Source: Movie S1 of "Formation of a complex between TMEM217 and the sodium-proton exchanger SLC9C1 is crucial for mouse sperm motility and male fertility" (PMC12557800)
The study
The authors made mice lacking Tmem217, a gene of previously unknown function, and compared their sperm with wild-type sperm for shape, movement, signalling and ability to fertilise eggs.

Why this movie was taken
It is the wild-type reference for the sperm motility analysis. Mature spermatozoa from the cauda epididymis of wild-type mice were filmed after 10 min of incubation in capacitation medium; companion movies show a 120 min time point and knockout sperm. It is a single panel, with sperm bright on a dark background. No fluorescent marker is mentioned, and the main text does not state the optics. It was recorded at 50 frames per second and is described as played at 20 frames per second (2.5 times slower than real time). Only about half of the file's 553 frames are distinct, so many are repeats. No clock or scale bar is seen in the supplied frames, and no scale is given.

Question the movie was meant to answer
Do wild-type sperm move after 10 min of incubation, and if so, what fraction move, and how do their flagella and paths behave?

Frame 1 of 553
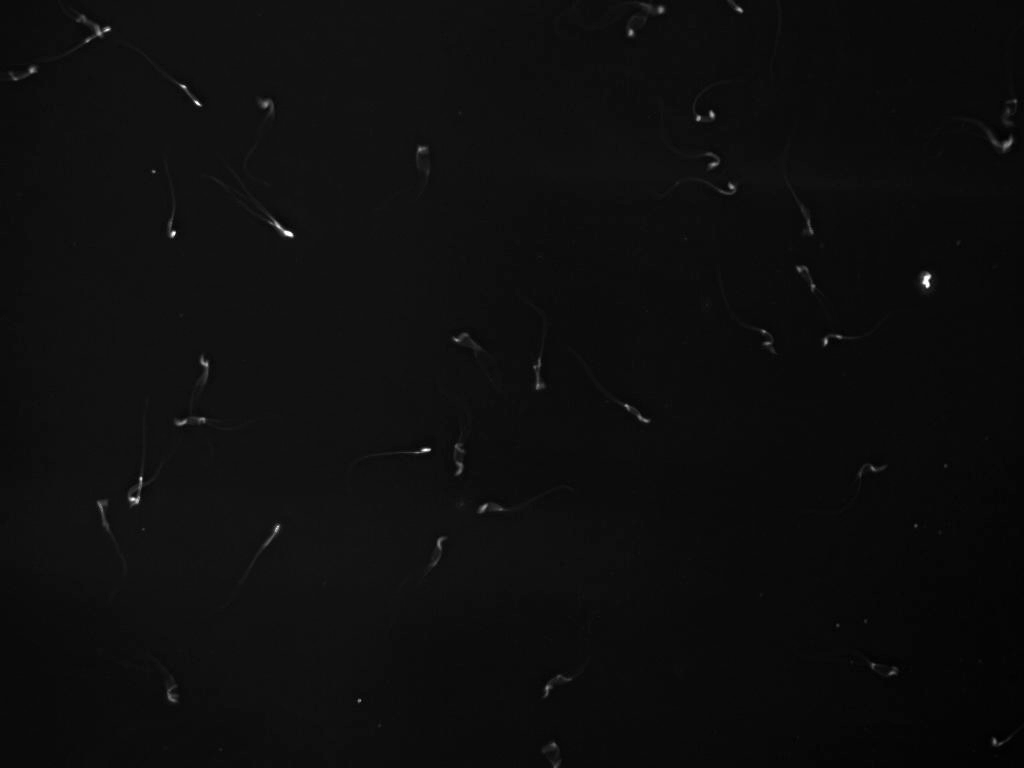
These are mature mouse spermatozoa from the cauda epididymis, each a hooked head carrying condensed DNA and an acrosome, driven by one long flagellum. In the flagellum, dynein motors slide the axoneme's microtubule doublets using ATP, supplied by midpiece mitochondria and by glycolysis along the principal piece, and restrained sliding becomes a travelling bend. From other work, sperm are kept quiescent in the cauda. On release, bicarbonate activates soluble adenylyl cyclase, and the resulting cAMP speeds the beat within seconds, while the tyrosine phosphorylation that marks capacitation takes about an hour [PMC4298566]. Ten minutes therefore mainly tests whether wild-type cells can start and sustain beating, the baseline for sperm lacking TMEM217.

Roughly thirty sperm lie scattered and mostly separate, so most can be judged individually. Many probably are already beating: their flagella are curved, and several midpieces are smeared or doubled into fans, as expected if they swept sideways during a single exposure. One cell near the upper left shows a bright, sharp head with at least two diverging tail outlines, which suggests a flagellum swinging about a nearly stationary head, or overlapping sperm. A few straighter, crisper cells could be immotile or simply between strokes. The motile fraction and paths need later frames.

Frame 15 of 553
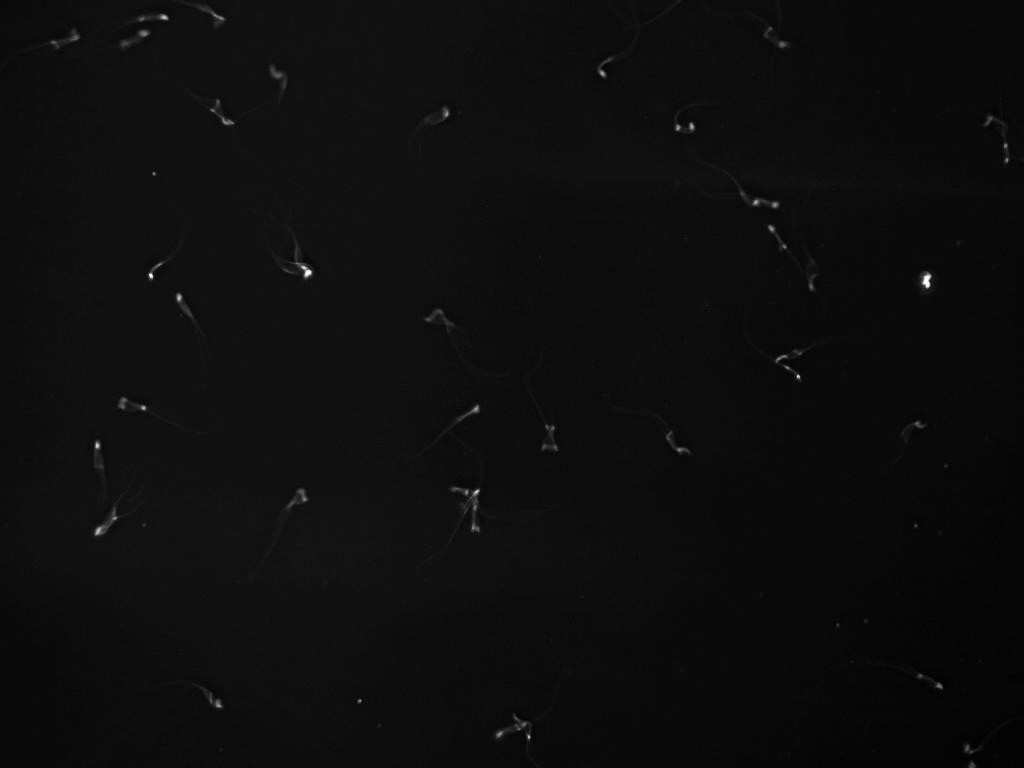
Nearly every sperm that can be followed is swimming head-first, so by 10 min the wild-type flagella are already turning dynein-driven bends into thrust. The crisp, straight cells that earlier looked possibly immotile have also advanced, so they were simply between strokes. Single cells switch between straight and curved, and their heads and midpieces swing from side to side, often smeared into fans within one exposure. This fits bends alternating between the two sides of the axoneme and travelling tailward while the head recoils.

Headings are scattered, as expected of individual swimmers rather than cells carried by a common flow. Progress varies: one tightly hooked cell at upper right moves about half as far as typical neighbours. Its flagellum is folded back sharply where the midpiece meets the principal piece, and this fold does not open as the rest of the tail beats, so its thrust is probably poorly directed.

The two-tailed figure at upper left is not pivoting on a stationary head, as I suggested. It moves forward with its tails persisting and is about twice as bright as single cells, so it is more likely at least two sperm joined at the heads.

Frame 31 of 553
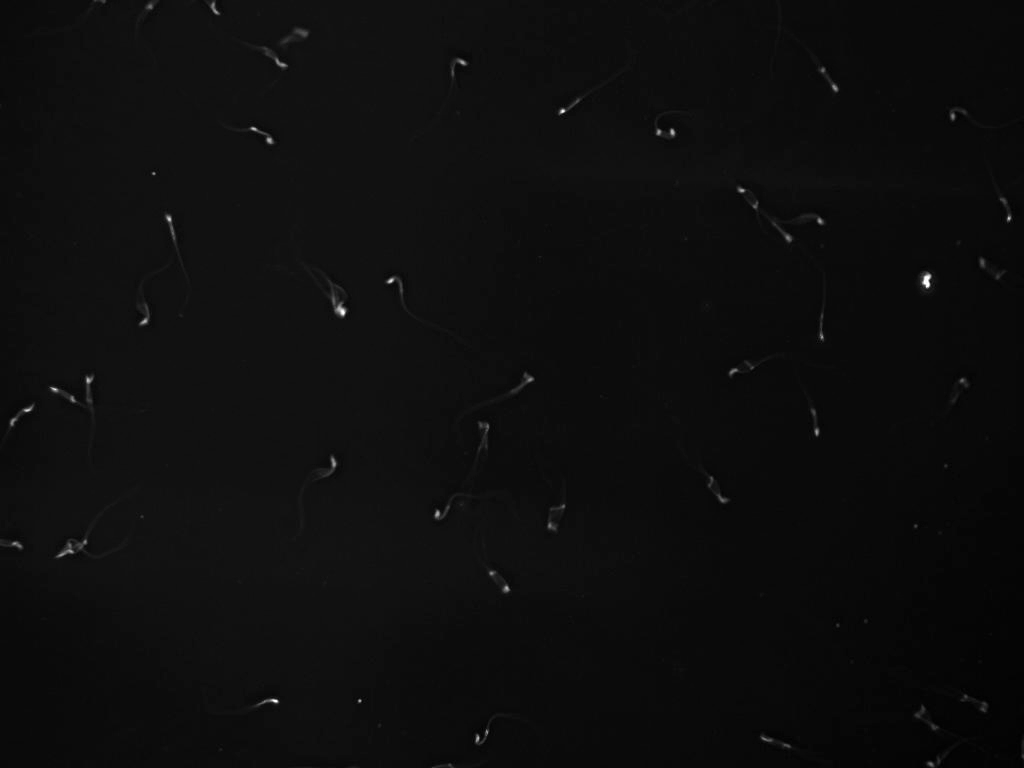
The wild-type sperm keep making forward progress on separate headings, so their flagella sustain thrust across repeated strokes. Neighbours swimming in opposite directions slide past each other, and another two cross at an angle without stalling or turning, while the crowded central group resolves into three diverging swimmers. These cells are therefore neither stuck together nor carried by one current, and probably pass at slightly different depths.

Individual midpieces alternate between straight, hooked and fan-smeared while their heads advance. Dynein activity probably switches between opposing sides of the axoneme, so sideways recoil largely cancels and thrust accumulates. This net progress is not the place-bound thrashing of strong hyperactivation.

The hooked cell travels with its fold leading and covers about 40% of a typical neighbour's distance, so the principal piece still pushes but the fold costs it propulsion. The two-tailed figure stays together as it advances, supporting a joined pair; a second one near the left edge splays its tails and bows its midpieces apart. I see no clearly immotile sperm.

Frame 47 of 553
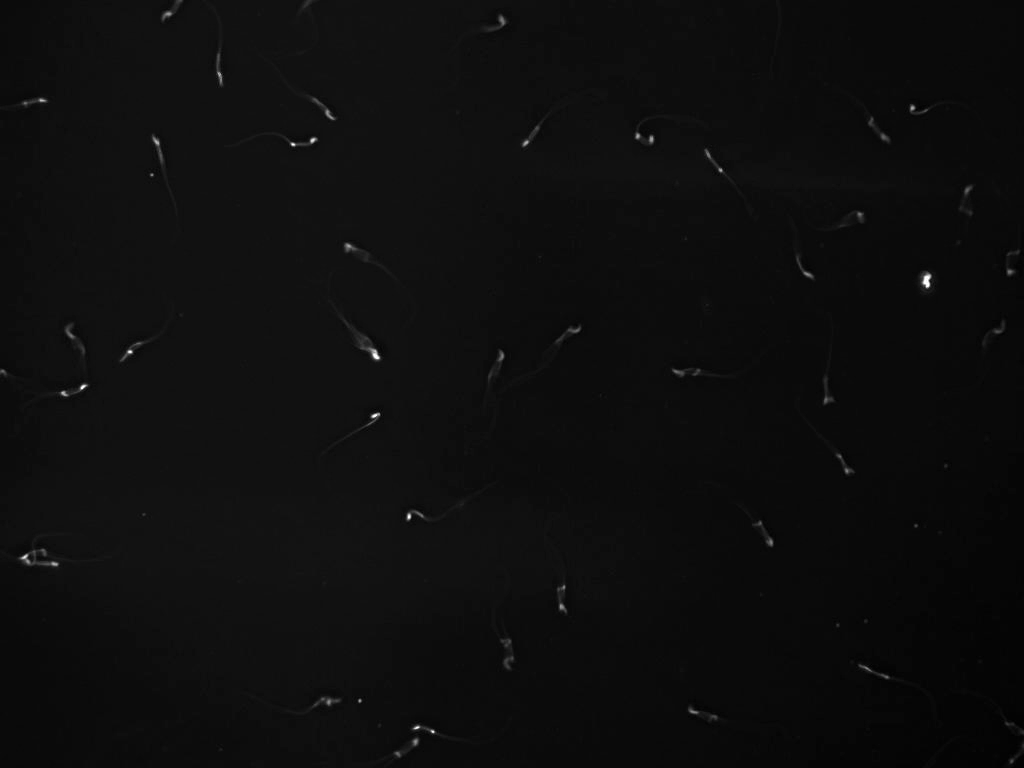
The wild-type sperm keep turning repeated strokes into travel, and suspended specks stay put among them, so this is self-propulsion rather than drift. One sperm swimming away from the joined pair runs twice through straight, swept and hooked midpiece shapes while its head steadily advances. That fits rhythmic bending, although the sampling is too coarse for a beat frequency. Near the left edge, three sperm cross and separate without sticking.

Paths are not all straight. The sperm left of the pair swings from swimming downward toward the left as it advances, probably because its bends are slightly stronger on one side. The tightly curled cell differs in kind: its midpiece stays folded against the principal piece at an unchanging angle, a fixed fold rather than a strong stroke, and it covers only about a third of the distance of typical neighbours.

The pair advances about as far as single cells while its midpieces bow apart and realign and its tails converge and splay. The two flagella therefore probably beat independently, with the heads attached. I still see no clearly immotile sperm.

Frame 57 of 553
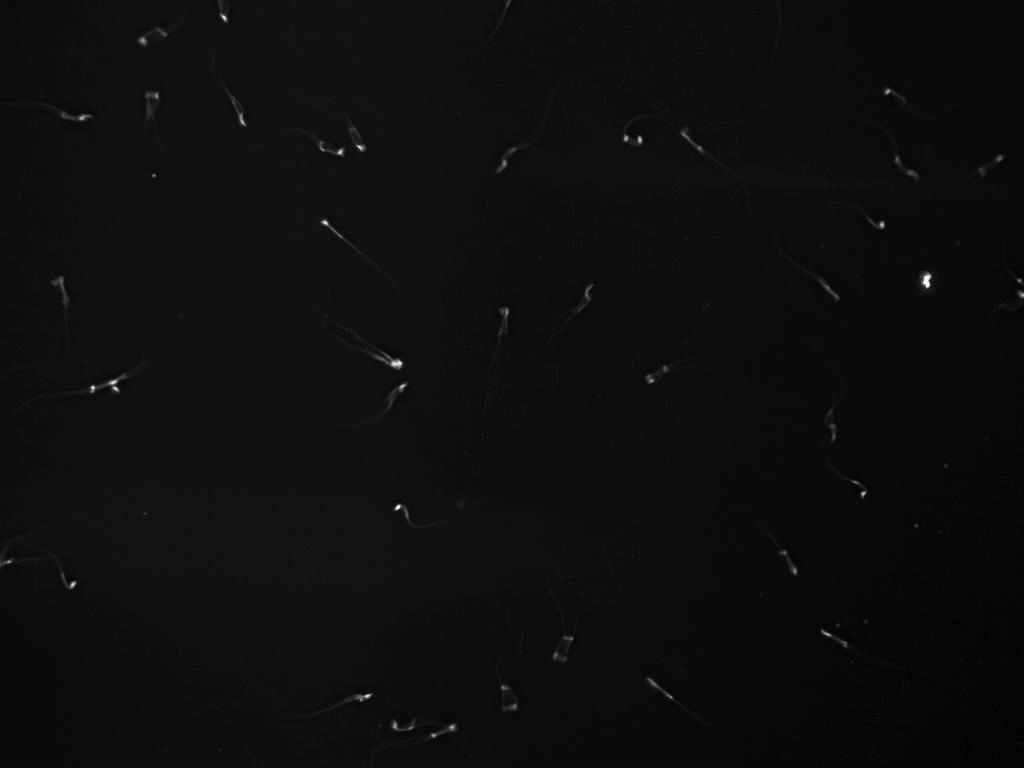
The wild-type sperm keep converting side-to-side bending into forward travel, and meetings do not interrupt it. Near the left edge, the second two-tailed figure meets a sperm that has swum in the opposite way. The lone swimmer emerges behind it and the figure continues out of view. Its two tails were already present, splaying and looping from one set of heads, well before that swimmer reached it, so it is probably another joined pair rather than a crossing. The pair upper left of centre behaves the same way: its midpieces bow into loops, close together and splay into a V, yet its heads stay together. This strengthens the case for attached heads with separately bending flagella. Its advance now falls somewhat behind that of neighbouring single cells, perhaps because the two thrusts partly oppose each other.

The sperm left of the pair, which I described as turning, swings back and continues mainly downward, so that change was largely yaw from the beat rather than a lasting turn. The tightly curled cell still creeps with its fold intact. Even this poorest swimmer moves, and no clearly immotile sperm is visible.

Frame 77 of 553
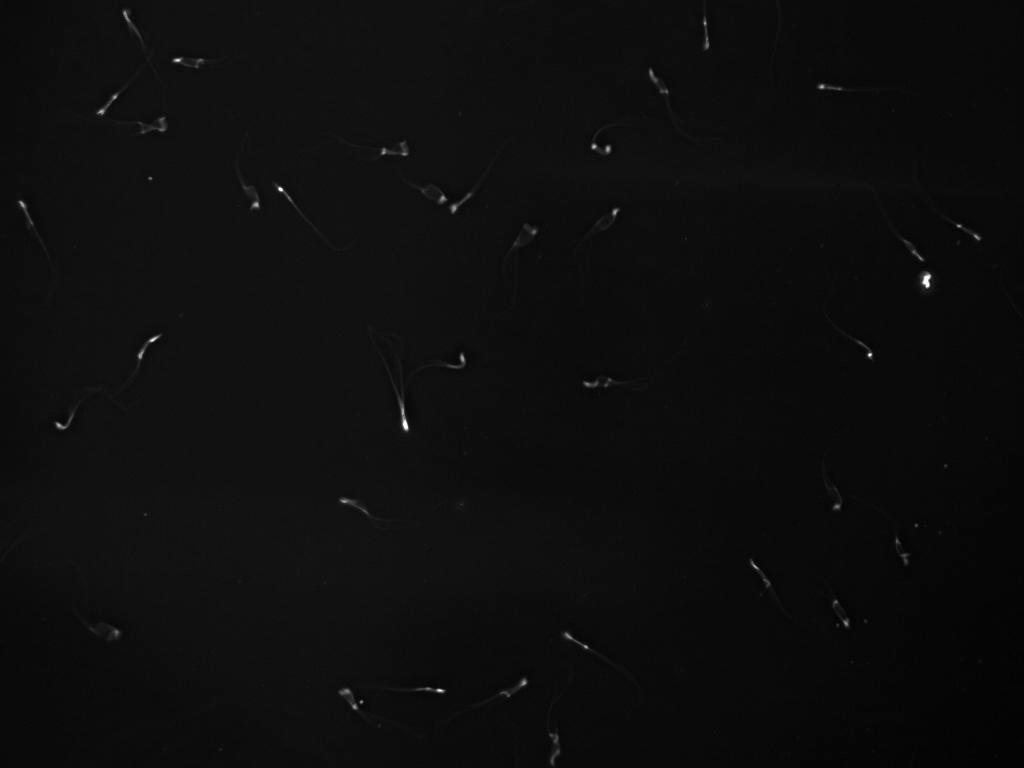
The wild-type flagella keep up their thrust through close encounters, but the joined pair has now turned. A single sperm drives across the pair's heads, emerges on the far side and holds roughly its original course. Over the same interval the pair swings by about 40 degrees to head nearly downward, while its midpieces bow apart and then close into a narrow V. Contact or local flow from the passing cell may have tipped the pair, but uneven thrust from its two flagella could do the same.

Near the left edge, the sperm that had been descending beside the pair meets an upward swimmer; the two overlap and then separate fully in opposite directions. At lower right two sperm heading opposite ways pass cleanly. The curled cell keeps its fold and covers about half its neighbours' distance, so the bent flagellum still limits propulsion.

I should qualify my earlier statement on immotility: a faint tail-like filament at the upper edge has not moved, and could be an inactive sperm with its head out of view, or debris.

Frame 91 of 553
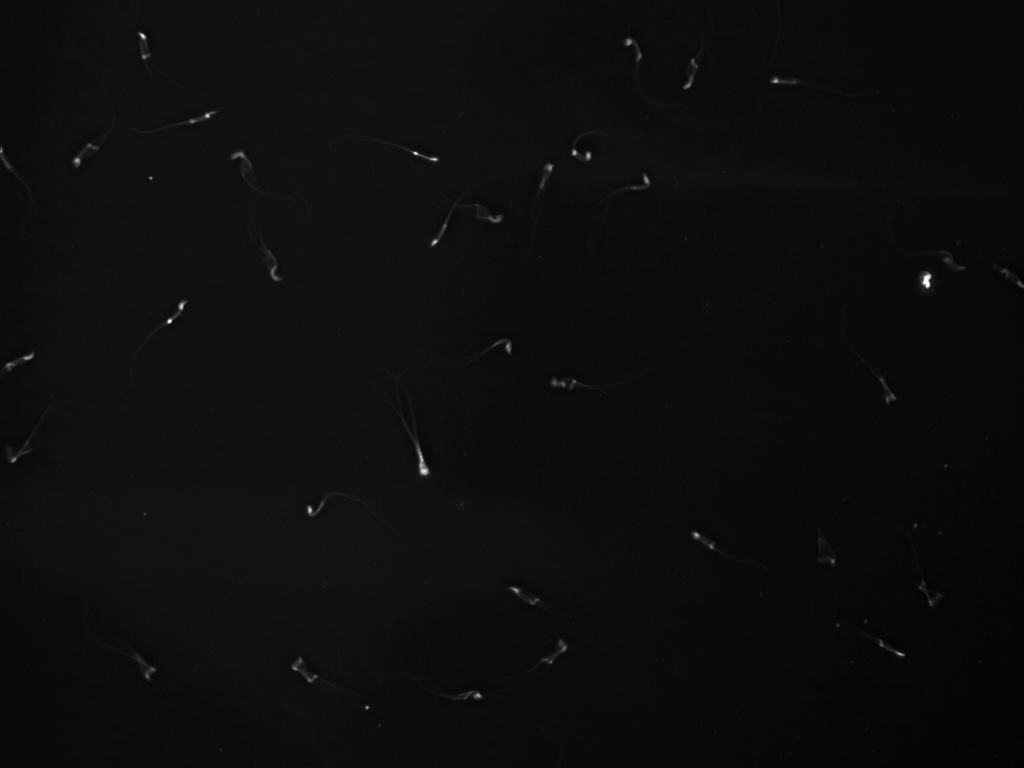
The wild-type sperm keep up steady thrust, and the joined pair shows that its two flagella change how they beat together. Its midpieces bow and cross into loops, sweep together to one side, cross again and realign into a narrow V, while the heads stay attached. The flagella are therefore probably not locked in phase. The pair now advances about as far as many single cells, so its earlier lag was not lasting. It also stays on a mainly downward course once the passing sperm has moved off, which slightly favours that encounter over persistently uneven thrust as the cause of the turn.

Near the upper-left edge, a lone sperm that came down into view keeps curving clockwise, its heading swinging from leftward to up and left with no neighbour touching it. Its bends are probably stronger on one side.

At upper right, a sperm reaches the bright immobile particle, pauses through a few strokes, then leaves on a shallower heading. Probably it was deflected while its flagellum kept pushing, though yaw could contribute. Elsewhere two pairs of single swimmers cross and separate. The curled cell still lags, and the tail-like filament at the upper edge remains still.

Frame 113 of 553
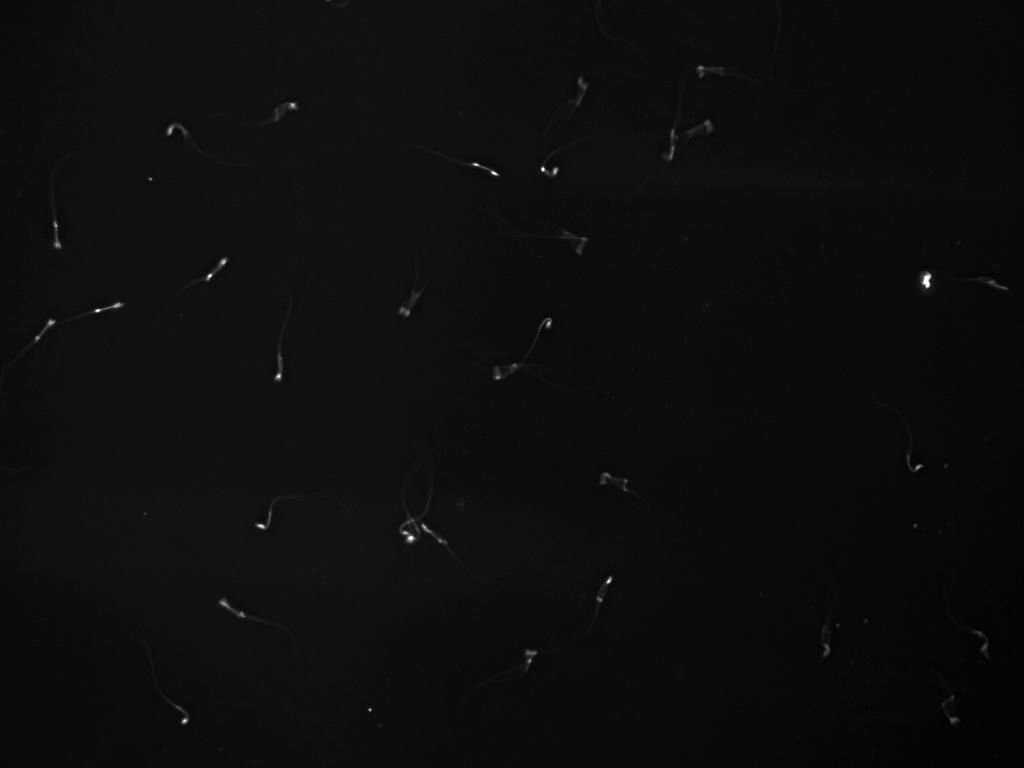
The wild-type sperm keep up forward swimming, and the joined pair now provides a partial test of what turned it earlier. It holds its downward course while its midpieces bow into loops, close to a narrow V, sweep sideways and loop again. The two flagella thus keep changing their relative bending without steering the pair steadily to one side, which further weakens uneven thrust as the cause of the turn. A single swimmer, among the faster cells here, has just reached the pair's heads from below; if contact or local flow tipped the pair before, this encounter could do so again.

Elsewhere, swimmers meeting near the centre, upper left and upper right keep moving without sticking. Another sperm passes right beside the curled cell, whose fold stays closed as it creeps about half as far as typical neighbours. The fold was there long before this pass, so it belongs to the cell rather than coming from contact. The filament at the upper edge is still motionless.

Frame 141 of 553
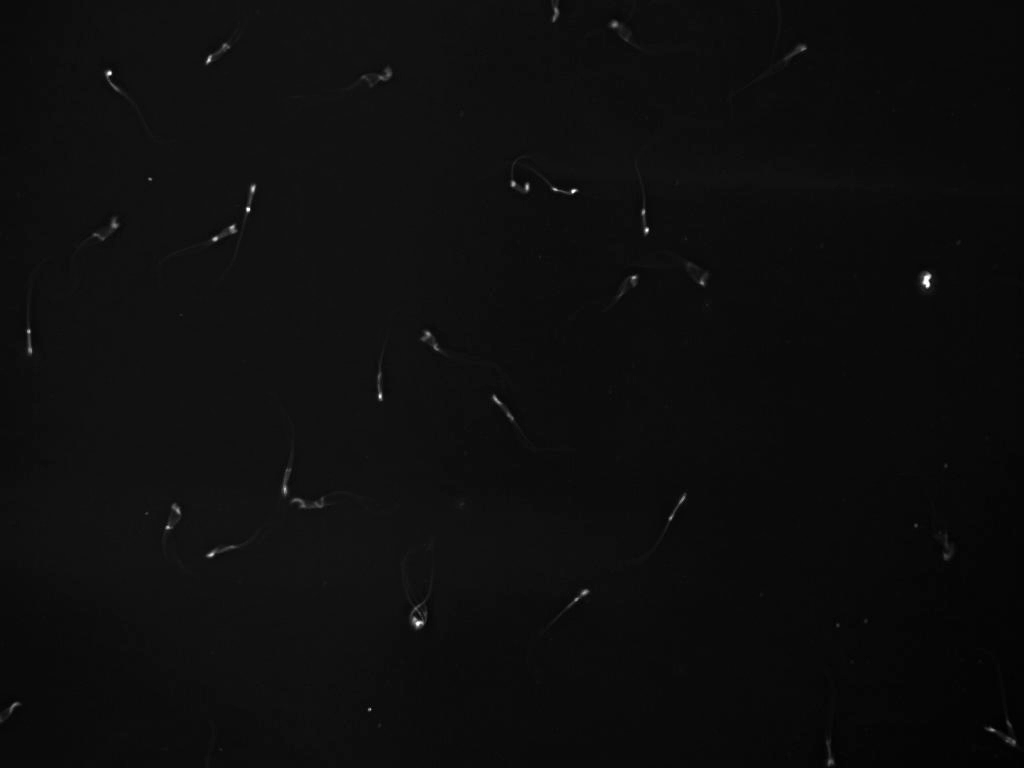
The joined pair comes through its second encounter without a lasting turn, so contact or local flow does not reliably steer it, and the cause of its earlier turn is again uncertain. The pair sways but keeps advancing downward. Its midpieces loop, sweep sideways, close briefly into almost one line and then loop again, which supports flagella that fall in and out of step. The lone swimmer that met its heads instead leaves more nearly leftward than it arrived and holds that heading. Probably it was deflected, having the thrust of one flagellum against two, though yaw could contribute.

The curled cell covers only about a third of a typical neighbour's distance, with its fold closed, while another sperm crosses it and continues. To the left of the pair, a sperm that repeatedly hooks and straightens also advances more slowly than many neighbours. Unlike the fixed fold, its hooks open with every stroke, so its slowness probably reflects an asymmetric beat. The filament at the upper edge remains still.

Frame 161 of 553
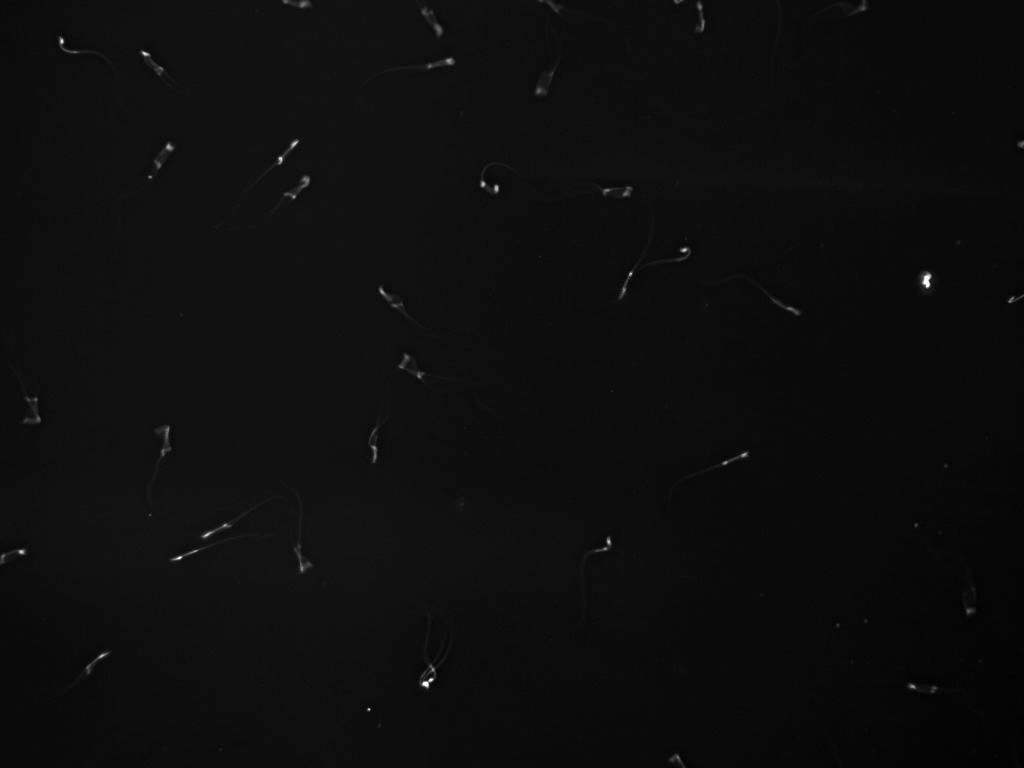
The wild-type sperm keep swimming, and one bends its path steadily without being touched. Near the upper left, a lone sperm turns smoothly from a downward-left to an upward-left heading, close to a right angle, while beating throughout. A sperm traced the same clockwise arc in the same place about 1.5 s earlier, so this is probably one cell swimming in circles that carry it out of view and back. In mouse sperm lacking the kinesin KIF9, such circling accompanies a flagellum that bends mainly to one side [PMC7136151].

Encounters remain brief. To the left of the joined pair, one sperm crosses another at nearly a right angle and both keep going; two more do the same right of centre. The first leftward swimmer then draws level with the slow hooking cell, which covers less than half its distance, again linking strong bending to poor progress. The curled cell likewise goes about half as far as typical neighbours, even after the crossing sperm has left.

The pair keeps heading downward, its flagella folding into a single line, then splaying. Extra tail outlines could be one flagellum swept within an exposure, or a third attached sperm. The upper filament stays still.

